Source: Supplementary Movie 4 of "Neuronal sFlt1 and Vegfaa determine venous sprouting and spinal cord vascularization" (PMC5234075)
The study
The authors change the levels of the growth factor Vegfaa and of its receptor Flt1, which also exists in a soluble form that binds Vegfaa, and test how this affects growth of the trunk vessels next to the spinal cord.

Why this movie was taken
It shows a wild-type sibling, as the comparison for movies of embryos with one or two mutated copies of flt1. No treatment to alter vessel growth is mentioned. Vessels are red (kdrl:HRAS-mCherry, made in endothelial cells) and endothelial cell nuclei are green (fli1a:nGFP). Single panel, live confocal time-lapse of the trunk. Arteries and veins are not labelled in the frames. The printed clock (bottom left, hours:minutes post fertilization) runs from 58:00 to 68:17 over 24 frames, so about 27 min per frame if evenly spaced. Scale bar 20 µm.

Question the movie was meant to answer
What do the endothelial cells and their nuclei do in trunk vessels of a wild-type embryo during these hours, and does the shape or branching of the vessels change?

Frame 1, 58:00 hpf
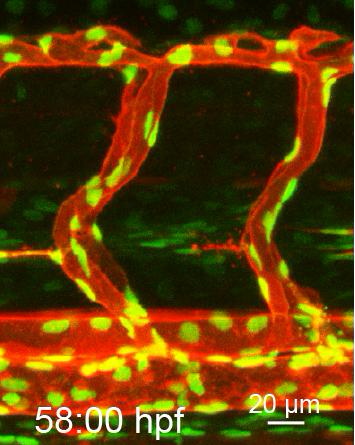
This is the trunk circulation of a wild-type zebrafish embryo, where endothelial cells have already built a connected set of tubes. Intersegmental vessels run along two somite boundaries, joining the paired, partly looped dorsal longitudinal anastomotic vessel (DLAV) near the spinal cord to the axial vessels below, the dorsal aorta and, beneath it, the vein. HRAS-mCherry marks endothelial membranes and nGFP their nuclei, so cell position and division can be followed. The left vessel shows two overlapping outlines, probably the left- and right-body vessels seen through one another. The tubes look lumenized, with bright walls flanking a dimmer interior, and their nuclei are mostly elongated along the vessel axis. One left tube's base seems to cross the aorta toward the vein, so it is probably venous; the right vessel appears to meet the aorta, but nearby cells make its identity uncertain. Thin processes leave both vessels near the horizontal myoseptum.

In other work, Vegfaa drives endothelial sprouting and proliferation through Kdrl/Kdr receptors, while Flt1, especially its soluble form, sequesters Vegfaa. With both flt1 copies intact, this embryo tests what vessels do when that brake is normal. At 58 hpf primary sprouting is complete here, and no branch enters the dorsal region between the two vessels. The DLAV, with small loops and a pointed extension, still looks capable of remodelling.

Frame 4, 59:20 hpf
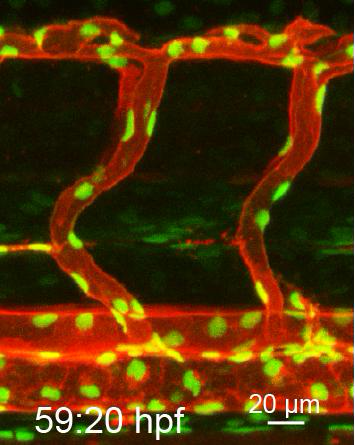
The endothelium is redistributing cells inside existing tubes, not branching. In the DLAV, just beside the left vessel's junction, one large nuclear mass stays joined until 58:53 and by 59:20 is replaced by two rounder nuclei about 13 µm apart. A division would fit, but the mass already covers about as much area as the later pair together and looks two-lobed at 58:26, so two overlapping nuclei moving apart fit equally well. In the left vessel, one nucleus of an overlapping pair moves dorsally by roughly 15–20 µm relative to its neighbours, mostly in the first half hour. The nucleus at the vessel's top shifts onto the DLAV floor and turns along it, as expected of a cell migrating within the wall. At the myoseptum, another nucleus leaves the vessel junction along the thin process, possibly a parachordal (lymphatic precursor) cell.

Several nuclei and the wall of one of the left vessel's overlapping tubes fade together, which suggests drift out of the imaged depth rather than cell loss. DLAV loops persist and no sprout enters the dorsal space.

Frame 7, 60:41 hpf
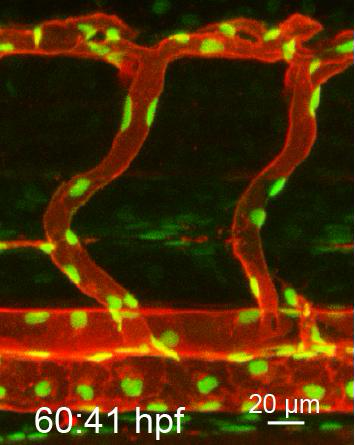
The endothelial cells keep rearranging within intact tubes. In the DLAV, the two nuclei that came apart beside the left vessel's junction separate further, from about 13 to 17 µm, mostly by 59:47. One then flattens against the wall and the other broadens, as cells do when they spread along a lining; this would follow either a division or the parting of overlapping cells. In the vein, a lobed nucleus moves along the wall and becomes oval without yielding a second one, more like deformation during migration than mitosis.

At the myoseptum, the nucleus I described as leaving along the thin process has instead returned to the vessel junction and shortened, so its movement is reversible.

The second tube beside the left vessel fades to a stump as several deeper nuclei and an aortic nucleus disappear, fitting loss of the far side from the imaged depth rather than regression. The remaining left tube crosses the aorta to the vein, making venous identity likelier; the right one's base flares into the aorta, favouring an artery. No new branch forms between them, and the DLAV's pointed extension becomes blunter.

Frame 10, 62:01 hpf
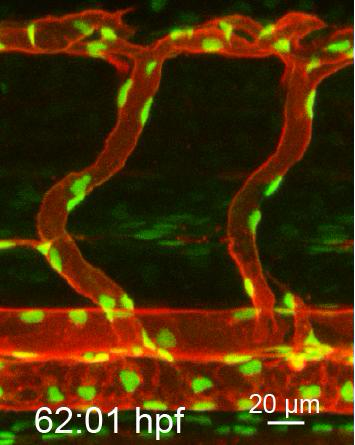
The clearest event is an endothelial cell migrating dorsally through an existing wall. At the left vessel's bend, the inner-wall nucleus advances steadily by about 20 µm, elongating as it approaches a nearly stationary nucleus. If this vessel is venous, the cell is moving against blood flow, as endothelial cells do in zebrafish venous intersegmental vessels (PMC6294260); flow is not visible here.

In the DLAV just beyond the left vessel's junction, the flattened nucleus becomes two-lobed by 61:34. Its total area stays that of a single nucleus and the lobes stay in contact, so folding over the tube, or partial overlap with a neighbour, is likelier than division. Another nucleus appears at the top of the left vessel, origin unclear, so it should not be counted as proliferation.

The DLAV grows a short, filopodium-like spike. Beside the right vessel's base, a cell keeps the thin process that had already reached the vessel wall by 60:14 and draws it out straighter. Neither becomes a lumenized branch, and the dorsal space stays empty: the endothelium is still active, but the network's overall layout holds.

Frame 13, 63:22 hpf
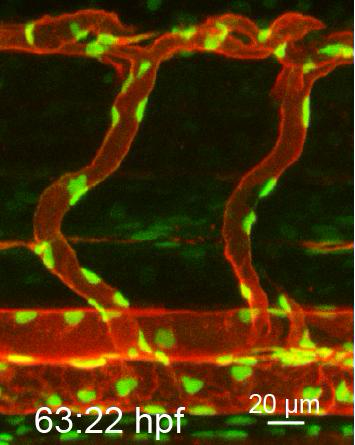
The clearest event is very probably an endothelial division inside the upper left vessel. One wall nucleus broadens and dims at 62:28, and by 62:55 is replaced by two smaller, still dimmer ones about 10 µm apart, each roughly half its area; these lie nearly 19 µm apart along the vessel axis by 63:22, and one has brightened again. No neighbouring nucleus could easily have supplied the second, so the cell probably added to the tube's lining rather than to a branch. Endothelial cells in zebrafish venous intersegmental vessels also divide during remodelling in other work (PMC6294260).

Near that vessel's base, a cell migrates: one of four crowded nuclei sits about 16 µm further dorsal by 62:28 and then holds position, while another stretches along the opposite wall. All four were already distinguishable earlier and the count stays the same, so no division is needed.

In the DLAV, the short spike has given way to protrusions into the gap beside the loop: a curved fragment at 62:55, then a longer, tapered process at 63:22, reaching toward the segment beyond the junction. Endothelial cells may be starting a new bridge there, but contact is uncertain and no lumen is visible. The dorsal space between the two intersegmental vessels remains unbranched.

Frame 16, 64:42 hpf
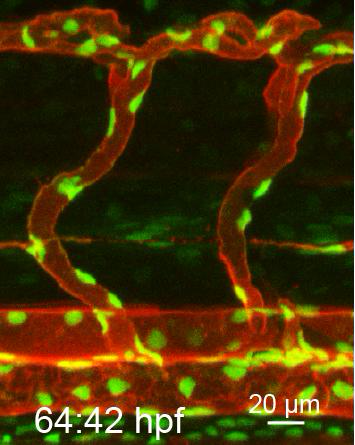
The probable daughters inside the upper left vessel keep separating, from about 19 to roughly 34 µm, mostly by 63:48. One migrates dorsally to the DLAV junction while the other slides ventrally and flattens. This strengthens the division reading and shows how new endothelial cells spread along an existing lining. Near the base, another nucleus moves about 9 µm down the wall crossing the aorta, so migration within this vessel is not uniformly dorsal.

The DLAV process I read as a possible new bridge is replaced by a broader protrusion above the gap at 63:48, and neither remains at 64:15, leaving a ragged loop end; these protrusions were probably exploratory. The thin process beside the right vessel's base also shortens. At the myoseptum, by contrast, a parachordal cell's process now reaches almost to the right vessel, mostly in the last half hour, as its nucleus follows.

Blunt pouches widen beside both vessels' tops, but a faint aortic nucleus also appears, so a depth shift revealing far-side vessels is likelier than sprouting.

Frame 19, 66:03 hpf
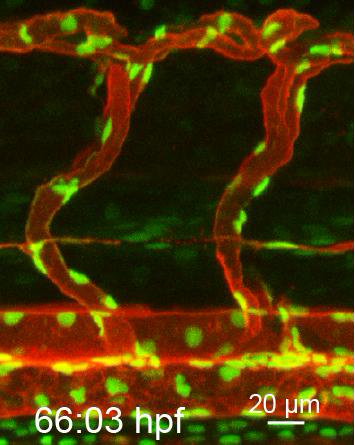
The clearest event is cell migration along the myoseptum. The parachordal cell that earlier extended a process toward the right intersegmental vessel now brings its nucleus after it, about 25 µm closer, with over half of that after 65:36. Its process reaches the vessel and by 66:03 appears to cross it. In other work, lymphatic precursors leave the myoseptum along arterial intersegmental vessels (PMC9042226), so this cell may be approaching such a track, though its identity is unmarked. At the left vessel's myoseptal junction, another cell's nucleus stretches ventrally along the wall.

In the upper left vessel, a wall nucleus migrates dorsally by roughly 17 µm, joining another at the DLAV junction. The two-lobed DLAV nucleus draws in its far lobe and ends about 10 µm closer to that junction, on the tube's outer roof, where membrane signal around it weakens; it may be leaving the lining or moving in depth.

Two small protrusions come and go: a strand in the DLAV gap at 65:09, gone by 65:36, and a ragged process with a faint nucleus beside the left vessel's top, on the side away from the right vessel. The pouches lengthen into overlapping tubes as nuclei, a second basal stump and the aortic nucleus come into view together, strengthening the depth-shift reading. No sprout enters the dorsal space between the vessels.

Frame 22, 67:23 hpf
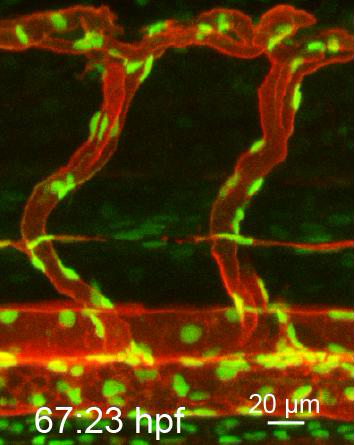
The parachordal cell at the myoseptum continues its migration and arrives at the right intersegmental vessel. Its nucleus travels roughly 22 µm in uneven steps, about 6–10 µm per half hour, and now overlaps the vessel while a thin process continues beyond it toward the left vessel. The nucleus trails the process, as expected of a crawling cell. Lymphatic precursors usually travel along arterial vessels when they leave the myoseptum in other work (PMC9042226), but this one has so far stayed on the myoseptum, apparently crossing the vessel.

At the left vessel's myoseptal junction, one nucleus stretches across the vessel onto the thin process while another remains on the wall just ventral. These are two neighbouring cells that were already separate around 61:30 and then overlapped, so migration explains their parting and no division is needed.

In the upper left vessel, an additional nucleus brightens from a faint one beside the existing one as a second tube's walls sharpen, so deeper cells coming into view are likelier than proliferation. The ragged process beside this vessel's top, with its faint nucleus, retracts and frays out again. The DLAV loop end stays ragged, but the dorsal space remains unbranched.

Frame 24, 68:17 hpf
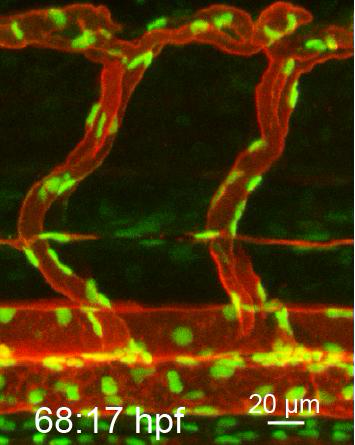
The parachordal cell crosses the right intersegmental vessel without turning along it. Its nucleus moves about 15 µm relative to the vessel, in two similar steps, and shortens as it emerges on the side facing the left vessel. At least here, this unmarked cell did not use the vessel as a track. A nucleus at the left vessel's myoseptal junction shifts about 10 µm onto the process pointing toward it. The two cells may be extending one parachordal strand, but a gap remains between their processes.

In the DLAV loop above the right vessel, two nuclei that had overlapped move about 13 µm apart; both were already distinct at 66:03, so this is rearrangement, not division. At the right vessel's top, a nucleus turns from the DLAV branch to align with the vessel's axis, shifting a few micrometres ventrally, so cells also move between the DLAV and the intersegmental lining. The frayed protrusion beside the left vessel's top, with its faint nucleus, disappears, either withdrawn or out of the imaged depth.

Over the ten hours, these wild-type endothelial cells migrated and very probably divided at least once within existing tubes. DLAV protrusions were transient, and no sprout visibly entered the dorsal space between the vessels.

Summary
Intersegmental vessels connect the dorsal aorta and vein with the DLAV beside the spinal cord. In this wild-type embryo the tubes were already lumenized at 58:00, and the endothelium rearranged within them rather than building new trunk vessels. In other work, Flt1, especially its soluble form, limits the Vegfaa available for sprouting, and its loss causes over-sprouting from venous intersegmental vessels (PMC5123865); neither molecule is visible here.

A cell very probably divided inside the upper left vessel (62:28–62:55): its nucleus broadened and dimmed, then two half-sized nuclei appeared and separated to about 34 µm by 64:42. A DLAV pair that parted at 58:53–59:20 may be a division or two overlapping cells. Another cell migrated about 20 µm dorsally around the left vessel's bend by 62:01. The DLAV repeatedly sent protrusions into a gap beside its loop (62:55–63:48, again at 65:09), and each was gone within one or two frames. From about 64:15, a presumed parachordal cell crawled along the myoseptum at roughly 17 µm per hour, reached the right vessel by 67:23 and emerged beyond it by 68:17. Overlapping tubes and nuclei faded early and reappeared late, which best fits changes in imaged depth rather than regression and regrowth.

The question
The movie answers the question largely. Endothelial cells clearly migrated within vessel walls in both directions, and nuclei elongated or rounded as they moved. One division is well supported (62:28–64:42); most other apparent splits were overlapping nuclei parting. The two intersegmental vessels kept their overall course and gained no lumenized branch, and no sprout entered the dorsal space between them (compare 58:00, 63:22 and 68:17). Branch shape changed mainly in the DLAV, where loops shifted and protrusions were transient. In the study's companion movies over similar hours, an flt1 mutant sends a sprout across the dorsal space and a heterozygote extends protrusions into it, so this embryo is a quiet baseline. Depth changes prevent reliable nuclear counts, and one embryo of each kind cannot establish cause.

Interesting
1. The parachordal cell crosses the right, probably arterial, vessel without turning along it (66:03–68:17), although lymphatic precursors usually leave the myoseptum along arteries (PMC9042226). They may pass some arteries and continue along the myoseptum. The movement is clear; the cell's identity is not. Prox1 and arterial reporters, longer imaging, and disruption of Cxcl12 guidance would test this.

2. In the left, probably venous, vessel, several nuclei move dorsally while others move ventrally. In other work, cells in venous intersegmental vessels migrate against blood flow and some divide (PMC6294260); flow may bias migration here, with division adding local spreading. I am confident of the mixed movement but not of its cause. Imaging labelled blood cells alongside tracked nuclei, then reversibly slowing the heart, would test it.

3. A small opening in the DLAV left of the left vessel's junction persists from 58:00 to 68:17, partly hidden by nuclei, while the gap beside it receives protrusions that never become a lasting bridge. The DLAV may keep its loops at this stage, with exploration rarely leading to fusion. I am confident that the opening persists, less so of the reason. Deeper stacks with a plasma dye would show whether both arms carry flow, and mild Vegf receptor inhibition could test whether protrusions depend on Vegf.

